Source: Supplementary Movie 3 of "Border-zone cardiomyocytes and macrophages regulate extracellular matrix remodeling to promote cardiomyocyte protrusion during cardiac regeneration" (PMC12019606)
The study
The authors freeze-injure (cryoinjure) the ventricle of adult zebrafish and study heart muscle cells (cardiomyocytes) at the border between surviving muscle and injured tissue, using fixed sections, live slices and genetics.

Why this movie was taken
It is part of the basic live-imaging description of border-zone cardiomyocytes, here the trabecular (inner) ones. A living ventricular slice, cut at 100 µm, was made 10 days after cryoinjury from Tg(myl7:actn3b-EGFP) fish. Actn3b-EGFP marks the sarcomeres of cardiomyocytes only and is shown in white on black; other cell types and the injured tissue are unlabelled. No treatment is tested. The culture medium contains 2,3-butanedione monoxime. Single panel, confocal with 20x objective, one frame every 15 min for 12 h; the yellow clock gives hours. The yellow arrowhead follows the end of one cardiomyocyte protrusion. No scale bar is visible, and the frames do not label which side is injured.

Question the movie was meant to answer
What, if anything, do the ends of trabecular border-zone cardiomyocytes do over 12 h?

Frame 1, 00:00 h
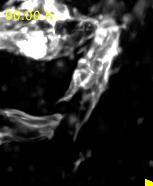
The tissue is the inner, trabecular muscle of an adult zebrafish ventricle, where cardiomyocytes join end to end into contractile strands. Actn3b-EGFP marks α-actinin, which anchors actin filaments at sarcomere Z-discs, so the signal mainly reports the contractile apparatus. In cultured slices, however, cardiomyocytes directly at the wound carry diffuse Actn3b close to the plasma membrane, with disassembled sarcomeres, while cells farther away keep striations (PMC8489017), so an outline here need not be sarcomeric. The dark spaces may hold unlabelled fibroblasts, immune cells, matrix or open lumen. In other work, border-zone cardiomyocytes partly dedifferentiate and divide, and new muscle eventually replaces the injured tissue. How these cells enter it is less clear, and the movie asks whether their ends move. Butanedione monoxime blocks muscle myosin and suppresses beating, so slow tip movements should stand out, though it could also dampen motility.

At 10 days after injury, the cardiomyocytes already differ in the shape of their ends. One dense trabecula splits into two tapering extensions, one short and hooked, the other long and slender, and their dimmer signal suggests less α-actinin toward the tips. A neighbouring strand keeps lengthwise myofibrils and ends more bluntly. A small labelled piece beyond the long tip could be a fragment or part of a cell passing out of focus. One frame cannot tell whether these tips are advancing, retracting or static, or were shaped by slicing.

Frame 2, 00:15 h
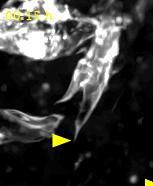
The tracked tip has neither advanced nor retracted measurably in 15 minutes, ending almost exactly where it did at the start. Behind it, the contractile scaffold now looks different: a second, thinner Actn3b-positive strand runs from the dense trabecula and meets the outer strand just short of the tip, where there was only patchy signal before. That corrects my description of a single slender extension. The two strands may be bundles along the edges of one cell, with α-actinin-poor cytoplasm between them, or two processes around a gap.

A strand this long is unlikely to have assembled sarcomeres in 15 minutes. Outlines also sharpen in the short extension and the blunt neighbouring strand, so the tissue probably settled slightly through the focal plane. For the same reason, the short tip's slight lengthening and the neighbour's more pointed corner are not yet evidence of active protrusion.

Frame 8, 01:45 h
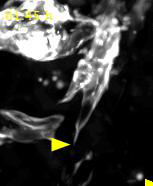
The long protrusion's tip lies farther from the trabecula than at the start, but the protrusion has probably settled outward rather than extended. The point where its two strands meet has moved by about the same distance, so the terminal stretch has not clearly lengthened. The blunt neighbour and the labelled piece beyond the tip have shifted the same way by a smaller amount, while the fork at the dense trabecula holds still. Soft free ends relaxing after slicing and mounting would move like this, whereas a tip pushing forward by actin assembly should leave the junction behind it in place. Even the tip's jump at 00:45 h and its return by 01:00 h are shared by the junction, so the protrusion rocks as a unit.

The short process reached farther around 01:00 to 01:15 h, then drew back by 01:30 h, ending close to its starting reach. This could be a brief exploration, but the same settling or a tilt through focus could contribute. The twin strands behind the long tip persist, consistent with a pre-existing scaffold.

Round bright bodies beside the short process change position and number between frames, and one touches it at 01:15 h. They may be drifting debris or phagocytes carrying fluorescent material, but this label cannot identify them.

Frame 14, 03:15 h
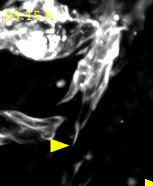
The long protrusion is nearly holding its position, and no migration has begun. Its tip ends only marginally farther out, a gain no bigger than its wavering between time points and no bigger than the continued outward creep of the strand junction behind it. The neighbour and the piece beyond the tip also creep the same way, now more slowly, so the free ends are still settling while the trabecular fork stays put. The short process looks shorter at 02:30 h and longer at 02:15 and 03:00 h, but a faint tip persists at 02:30 h, so much of that change is a dimming of its end and probing is only a possibility. The neighbour's thin spike at 02:30 h also points to a focus shift or movement during the scan.

Fine, evenly spaced oblique cross-bands near the base of the short process, clearest at 03:00 h, are probably Z-discs. If so, this cell keeps ordered sarcomeres behind a dim, α-actinin-poor end, and has not dismantled its contractile apparatus throughout.

The outer strand of the long protrusion has been fading along its middle since about 01:30 h, and by 03:15 h it carries roughly half or less of its early signal, while the neighbour has lost only about a tenth. The strand may be thinning, losing α-actinin or leaving the focal plane as it settles; the label cannot separate these.

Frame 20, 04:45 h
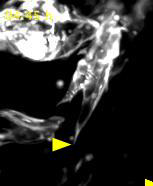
The long protrusion goes through an orderly cycle of extension and withdrawal. Its tip advances in successive steps until 04:00 h, then retreats in steps by 04:45 h to slightly behind its 03:15 h position, while both the fork and the strand junction behind it now hold nearly still. This is the first movement that belongs to the end itself and not to the whole protrusion. Several consecutive frames in each direction look less like random focus flicker than the earlier wavering did. The inner strand loses its middle from 04:15 to 04:30 h, just while the tip shortens, so focus may add to the withdrawal. Actin assembly could push the end outward until poor adhesion or tension pulls it back, but actin and adhesions are unlabelled, so this remains a guess. There is still no net migration.

The outer strand is continuous to the tip but has stayed at less than half its early signal, so its dimming was not a brief loss of focus: it may have thinned, or the strand now lies slightly out of plane. The short process roughly holds its reach.

Two kinds of band should be kept apart. The oblique bands beside the base return at the same place and angle at 04:00 and 04:45 h, as Z-discs coming in and out of focus would. The irregular bands within the short process itself, at 03:45, 04:15 and 04:45 h, vanish in between, and at 04:45 h its outline and the neighbour's end are jagged; residual twitching during scanning could produce those.

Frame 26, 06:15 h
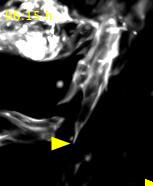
The long protrusion makes another small extension and withdrawal, and still goes nowhere. Its tip reaches farthest at about 05:15 to 05:30 h, draws back by 06:00 h, and ends close to its 04:45 h position while the fork behind stays fixed. Such a cycle would suit an end that extends but cannot hold its new position, through weak adhesion or tension from the muscle behind.

The evidence for movement is weaker than for the previous cycle. At the point of greatest reach, the inner strand loses its middle portion, leaving a spur near the tip and a stump at the trabecula, and it is reconnected by 05:45 h. Rebuilding that scaffold within 15 minutes is unlikely, so the strand probably left focus, and the tip may have tilted with it.

The short process lengthens slightly at 05:45 h, then returns. Its cross-bands have gone and its outline is smooth at 06:15 h, which fits twitching or a focus change better than rapid sarcomere disassembly.

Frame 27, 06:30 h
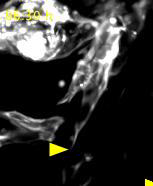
The tracked end extends again, reaching clearly beyond its 06:15 h position in a single 15-minute step. The lengthening lies in the last stretch: the small spur behind the tip and the fork at the trabecula both stay in place, so the protrusion is not being carried forward as a whole. The new end is thin and dim, as expected if actin pushes out an α-actinin-poor tip ahead of the sarcomere-bearing strand, though actin itself is unlabelled.

Focus remains a serious alternative. The inner strand again loses its middle just as the tip reaches out, as at 05:15 to 05:30 h, and thin labelled streaks appear elsewhere in the same frame. A tilt could therefore have exposed a tip that was already there.

The short process keeps its reach, but its end now looks split into two prongs with a meshed interior. That could be a second small extension, or another layer of the same cell coming into view.

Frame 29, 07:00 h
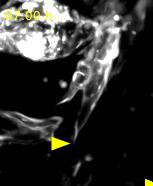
The long protrusion is withdrawing after its latest extension. It barely shortens by 06:45 h, then retreats more clearly by 07:00 h. The loss is confined to the end, because the point where its two strands meet and the fork at the trabecula stay put. The timing slightly favours real retraction over tilt: much of the inner strand is back by 06:45 h while the tip is still almost fully extended, so strand visibility and reach do not change in lockstep. A failed adhesion or tension from behind could pull such a tip back, but neither is visible here.

The short process keeps its reach. Its two prongs have become one smooth taper, so the apparent split was probably another layer in focus rather than a second extension. At its base, Actn3b rings a rounded dark space especially sharply now; the same space was already visible at 03:00 and 05:15 h, so it is a standing feature, possibly a nucleus surrounded by myofibrils or a gap between strands. The neighbour's blunt end does not advance.

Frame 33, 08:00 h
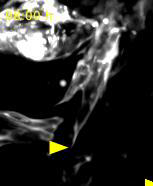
The long protrusion has turned from withdrawal back to extension, so its end remains dynamic instead of settling. It gains a little by 07:15 h, holds until 07:45 h, then takes a further, small step outward by 08:00 h. The trabecular fork and the point where the two strands meet stay nearly fixed, so the gain lies mostly in the thin terminal stretch. Renewed actin assembly there could drive it, though actin is unlabelled.

This cycle weakens the tilt explanation. The inner strand has already lost its middle by 07:30 h, yet the tip does not lengthen until 08:00 h, so the gap alone does not bring extra reach. A focus shift could still contribute to that single step.

The short process keeps its reach within small fluctuations. Oblique bands line its base only at 07:15 h, at the same place and angle as before, which suits Z-discs passing through focus better than sarcomeres assembling and dissolving within 15 minutes. The rounded dark space beside them stays open from 07:15 to 08:00 h with its Actn3b ring, so it remains compatible with a nucleus or a stable gap between strands. The neighbour does not advance.

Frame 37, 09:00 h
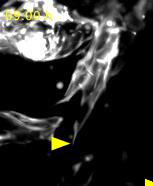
The long protrusion's end withdraws, re-extends and withdraws again, so the gain at 08:00 h is lost. It shortens through 08:30 h, lengthens at 08:45 h, then draws back by 09:00 h to about its 08:30 h reach. The spur and fork behind it move little, which places most of the change in the terminal stretch. Actin-driven pushing against tension or weak adhesion would explain this, though the 08:45 h rebound is a single time point and could include focus flicker.

The inner strand stays interrupted throughout, so its gap does not set how far the tip reaches. The gap has now lasted since 07:30 h, longer than any before; the strand may simply lie outside the focal plane for longer, or its α-actinin bundle may be thinner there, and this label alone cannot decide.

The short process reaches slightly farther at 08:30 h, just when the long tip is shorter, then draws back. Such opposite changes argue against simple slice drift, but not tilt. Oblique bands show again beside its base at 08:30 to 08:45 h, at their usual place, as in-focus striations would.

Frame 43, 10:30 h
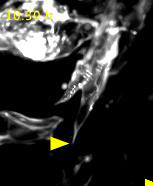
The long protrusion completes another small cycle of extension and withdrawal, again without net migration. Its tip wavers until 09:30 h, reaches farther at 09:45 h, then retreats to about its 09:00 h reach by 10:30 h. The greatest reach is a single time point and its faint end is only a little beyond the 09:15 h position, so this cycle is weaker evidence than those at 04:00 and 06:30 h. The junction of its strands and the trabecular fork stay nearly fixed, so the end itself changes. Actin-driven pushing without lasting adhesion remains a likely mechanism, though neither is labelled.

The inner strand is faintly continuous at 09:45 h, just when reach is greatest, unlike at 05:15 and 06:30 h, which further weakens the link between tilt and extension. It breaks at 10:00 h and is whole again by 10:15 h, so its long gap was probably a matter of focus and not a parted bundle. Focus still matters, because the short process also reaches slightly farther at 09:45 h.

At 10:30 h, bright jagged spots cover the short process and part of the outer strand, while the neighbour stays smooth. That local pattern suggests residual twitching of this trabecula despite butanedione monoxime. The regular oblique bands beside the base are different: they recur at one place and angle and are probably Z-discs.

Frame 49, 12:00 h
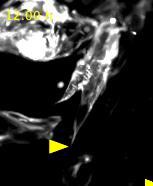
The long protrusion keeps extending and withdrawing to the end of the movie without holding its gain. Its tip steps outward by 10:45 h and reaches farthest at 11:15 and 11:45 h, but at 11:30 and 12:00 h its labelled end is back near its 10:30 h reach, although a faint trace may run slightly farther. The strand junction shifts only slightly and the trabecular fork stays put. Alternation at every time point means that the real cycle may be faster than the 15-minute sampling, or that focus and twitching make a dim end appear and vanish; nothing here shows stable attachment.

The short process now changes over several frames: it lengthens by stages from 10:30 to about 11:30 h, to its greatest reach since 01:15 h, and draws back by 12:00 h. The neighbour's blunt corner has crept the other way since about 06:00 h, withdrawing by nearly as much as the tracked tip swings, so ends in this field differ in behaviour.

The inner strand is interrupted at 10:45 h, faintly continuous at 11:15 and 11:45 h, and broken again at 12:00 h. It is thus visible when the tip reads longest, so focus may contribute to both here. Jagged spots return strongly at 11:30 h in the short process and outer strand, but not in the neighbour, again favouring local twitching.

Over 12 h, this trabecular cardiomyocyte's end repeatedly extends and withdraws from a stationary base. That shows local motility, but not migration of the cell or invasion of injured tissue.

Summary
In this slice, taken 10 days after cryoinjury, surviving trabecular cardiomyocytes carry α-actinin, marked by Actn3b-EGFP, into two tapering extensions. The tracked long protrusion has two strands that converge before a thin, dim tip. During the first 3 h the tip moves outward together with its strand junction, and the neighbour and the labelled piece beyond shift the same way, while the trabecular fork holds; the free ends are probably settling. After about 03:00 h the junction is nearly still and the tip changes on its own: it extends stepwise until 04:00 h and withdraws by 04:45 h, then extends at 06:30 h and withdraws by 07:00 h. These swings are less than a tenth of the fork-to-tip length. Smaller reversals follow at 08:00, 08:45, 09:45, 11:15 and 11:45 h, and the last gains are not held. The short process lengthens and shortens early, and again from 10:30 to 12:00 h, while the blunt neighbouring end slowly draws back after about 06:00 h. The outer strand loses more than half its signal in the first 4 h and does not recover by 10:00 h, which may be thinning or a small change of plane. Local actin assembly, opposed by tension or weak adhesion, could drive the tip cycles, but none of these is visible.

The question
The movie answers partly. A trabecular border-zone cardiomyocyte's end extends and withdraws from a stationary base, best seen at 03:15, 04:00, 04:45, 06:15, 06:30 and 07:00 h. The cell does not migrate. The small net gain from 00:00 to 12:00 h is no larger than the early shift of the junction and of the labelled material beyond, so it is not evidence of advance. After 07:00 h most reversals last one time point and successive positions show no persistence, so they may be undersampled motion or changes in a dim tip's visibility. Against simple tilt, tip reach after 02:00 h does not follow the inner strand's visibility or general sharpness. A sharp tip in the companion 3-day slice, read the same way, wavers by about half as much, although the scales may differ. The caption places this protrusion in the injured area, so its tip probes there, but no progressive invasion is seen in 12 h. One tracked end and a marker that may miss the true membrane edge limit generalisation.

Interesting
First, the cell keeps α-actinin strands close behind its motile tip and, beside the base of the short process, evenly spaced oblique bands that recur at one place and angle and are probably Z-discs. Protrusion may therefore not require complete sarcomere disassembly. I am fairly confident of the bands, less of sarcomeric order in the slender strands, because at the wound edge Actn3b can be diffuse and close to the membrane (PMC8489017). Cardiomyocyte-specific membrane and actin reporters, imaged in faster z-stacks, would place the real edge relative to Z-discs and rule out tilt.

Second, an Actn3b-positive piece lies roughly in line with the long tip throughout and ends slightly farther out. It could be a shed fragment, another cardiomyocyte's end, or a distal part joined by an unlabelled or out-of-focus bridge. My confidence in any one is low. A membrane label, deeper stacks and mosaic colour labelling would distinguish them.

Third, jagged edges and irregular bright spots appear in the short process and outer strand, notably at 10:30 and 11:30 h, while the neighbour stays smooth. Residual local twitching is moderately likely, perhaps reflecting different calcium handling or electrical coupling. Fast calcium and voltage imaging with graded butanedione monoxime would test this.

